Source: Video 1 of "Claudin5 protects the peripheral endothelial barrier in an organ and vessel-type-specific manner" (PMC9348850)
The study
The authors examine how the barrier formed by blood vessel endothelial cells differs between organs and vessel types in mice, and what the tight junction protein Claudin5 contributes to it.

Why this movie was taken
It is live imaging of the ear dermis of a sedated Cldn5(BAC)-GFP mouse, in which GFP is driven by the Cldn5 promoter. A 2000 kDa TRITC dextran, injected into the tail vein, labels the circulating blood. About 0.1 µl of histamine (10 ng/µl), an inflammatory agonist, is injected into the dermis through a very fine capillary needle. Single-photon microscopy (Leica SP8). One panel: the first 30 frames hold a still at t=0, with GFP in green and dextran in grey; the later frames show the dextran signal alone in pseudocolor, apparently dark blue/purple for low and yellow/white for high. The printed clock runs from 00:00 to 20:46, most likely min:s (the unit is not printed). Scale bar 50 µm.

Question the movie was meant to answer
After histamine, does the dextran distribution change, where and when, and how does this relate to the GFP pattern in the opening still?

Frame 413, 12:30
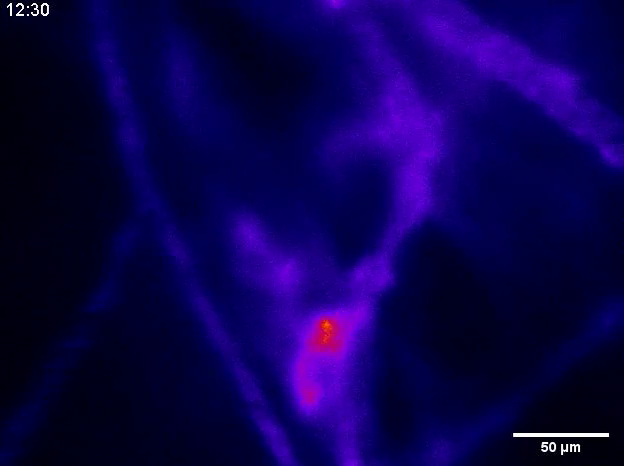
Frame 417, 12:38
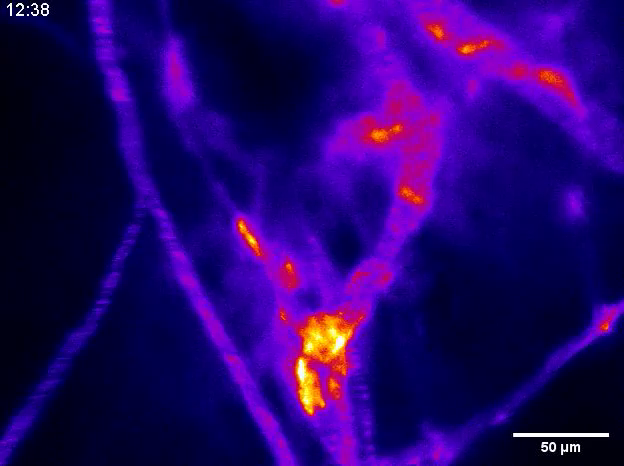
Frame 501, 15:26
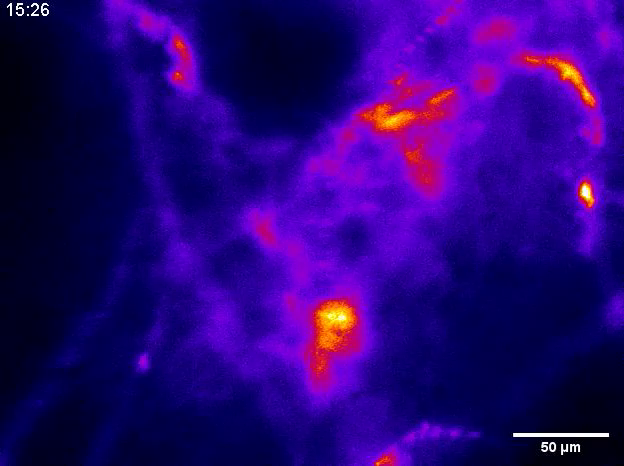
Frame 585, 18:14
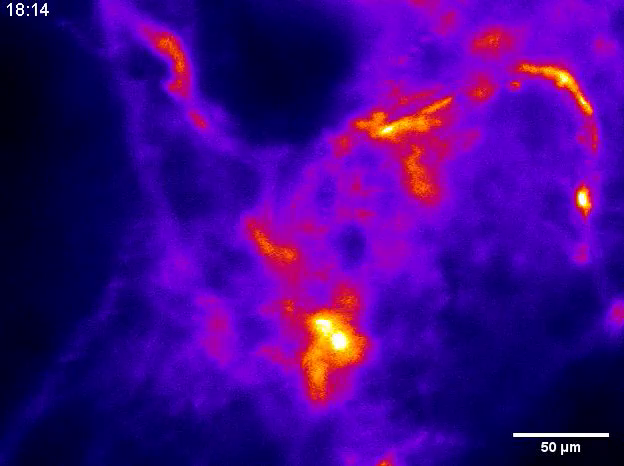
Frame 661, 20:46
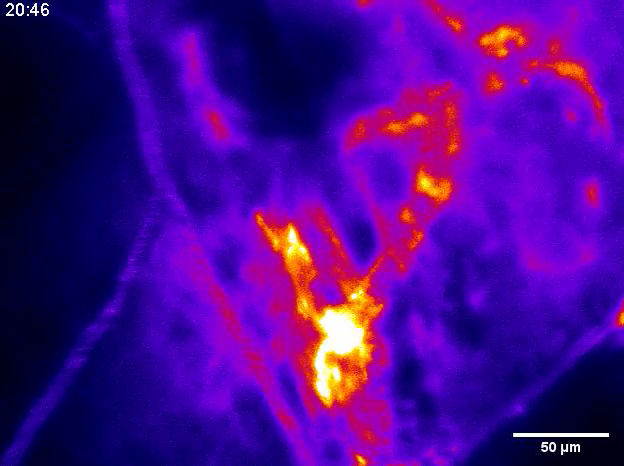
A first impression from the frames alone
A continuous dextran band appears near the path of the previously beaded GFP-high capillary. Seen: until about 13-14 min this gap held a finely beaded capillary (for example 05:46, 06:54, 10:42). From 16:22, and clearly at 16:58, 20:06 and 20:46, a brighter, unbroken stripe runs there, beside the narrow limb. The notes say haze hides this capillary, but the band looks linear rather than diffuse. Inference: dextran may track in a sleeve around the GFP-high capillary, that capillary may itself have begun to leak, or its column may have become continuous plasma. This is the best candidate exception to the rule that high Cldn5 promoter activity means no leak. Another limb coming into focus could look the same.

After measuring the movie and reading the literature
Late dextran stripe crosses, not sheathes, a capillary
In one mouse movie after histamine, a straight streak of leaked dye appears beside a Claudin5-rich capillary, but that capillary still carries red blood cells along its own path and the streak crosses it at about 30 degrees, so it looks like leaked dye lying in the tissue and revealed by a focus change; its source and the structure holding it are untested.

What cannot be tested comes first. The movie has one focal plane at a time, GFP only in the opening still, and no wall or matrix label. The source of the dye in the stripe and the structure holding it are therefore inferred. Everything below concerns one stripe and one capillary.

The stripe is real. A line search free to choose its angle picks an oblique line at about 30 degrees in 46 of 46 kept frames of 527-581 and 627-661, and in 0 of 21 frames when focus has moved away. Its stated onset is wrong: a weaker ridge wins in 14 of 44 earlier frames (419-525), and the sudden appearance near 16:15 matches a focus change. Within a constant plane it also brightens, so dextran accumulates there too.

The capillary persists. Passing red cells make moving bands, so frame-to-frame flicker picks out flowing vessels from still dye. At 627-637 and 639-661 flicker draws the GFP-high capillary as a near-vertical line (-3 and 0 degrees), as it did before; the stripe in the same frames lies at 33 and 30 degrees and its upper part does not flicker. So the beads were masked, not replaced. For 543-581 this is not shown in the gap: flicker there is weak, although the capillary's continuation past the confluence still flickers.

It is therefore not a sleeve along the capillary, nor the capillary's own column turned to plasma. Some results go against a clean separation: the two overlap where they cross, their angles converge where the capillary bends (intervals overlap in 527-541), and the lower stripe flickers slightly above background. My earlier left/right offset test was biased by its windows, as off-focus control frames showed, and is withdrawn.

No vessel of that course is visible in 10 of 10 early frames viewed. The stripe borders a dextran-poor dark zone with a second stripe on its far side, and is near-parallel to the arteriole. The best reading, inferred, is dye from neighbouring leaky GFP-low vessels in an oriented tissue gap. A lymphatic or a vessel without flow stays possible.

The paper reports leakage here only from GFP-negative vessels, and no leakage sites in fully GFP-positive capillaries. Fig 2A, the same field, ends at 650 s. The nearest known work, in the same mouse line and tissue with another agonist, gives the same rule (PMC6048163); linear tracer tracks in connective tissue are known at larger scale (PMC9624367). The stripe gives no support for an exception to the Claudin5 rule, but a small hidden leak at the crossing cannot be excluded.

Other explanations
1. Sleeve around the GFP-high capillary: about 7%. For: they overlap at the crossing (stripe x 89-90, capillary x 90-91 at that row) and converge below. Against: about 30 degrees apart over a shared 65 px in 627-661; a sleeve would follow the path. A short sleeve low down is not excluded.
2. The GFP-high capillary leaks at the crossing and feeds the stripe: about 7%. For: haze and overlap hide it. Against: no separate bright focus there by eye; bright GFP-low neighbours; the paper plots no leakage sites for +/+ capillaries (Fig 2B). No direct test is possible.
3. Continuous plasma column in the capillary: about 1%. Against: beads and flicker at 627-661. For 543-581 the gap segment alone cannot exclude it.
4. Another GFP-low vessel, or a lymphatic, coming into focus: about 10%. For: tied to focus, linear. Against: not seen in 10 of 10 early frames, no flicker, brightens with time. A vessel without flow, or a lymphatic filling with dextran, remains open.
5. Noise or display gain: negligible (0 of 21 control frames).

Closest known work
Nearest: PMC6048163 (opened, passages; Honkura 2018). Same mouse line, ear dermis and 2000 kDa dextran imaging; VEGFA leakage from mixed/GFP-negative capillaries and venules, none from GFP-positive segments; red-cell patterns set by scan speed used to read flow. Differs: agonist; no late oblique stripe in the passages read. PMC9348850 (opened, source): same movie and rule, stripe not mentioned in the passages read. PMC9624367 (opened, passages): tracer forms belts in connective tissue around mouse neurovascular bundles; differs: injected tracer, gap about 300 µm, large vessels. PMC6797508 (opened, passages): tracer along oriented connective-tissue fibres in human cadavers; very different scale. Searches in checks gave nothing closer. Left as new: only a local detail of where leaked dextran lies in one field.

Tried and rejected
Row-by-row offset test: rejected as evidence, since its search windows forced the sign and it passed in 21 of 21 control frames; replaced by an unconstrained line search. The stripe slopes in a check came from a similar guided window and are not relied on. Per-frame bead count: weak, since it passes in 16 of 21 off-focus frames. Sharpness as a focus index fell as leakage grew. Correlation with the arteriole region mixes plane and leak growth. A one-dimensional bead kymograph made stripe and capillary seem to coincide; two-dimensional flicker maps separated them.

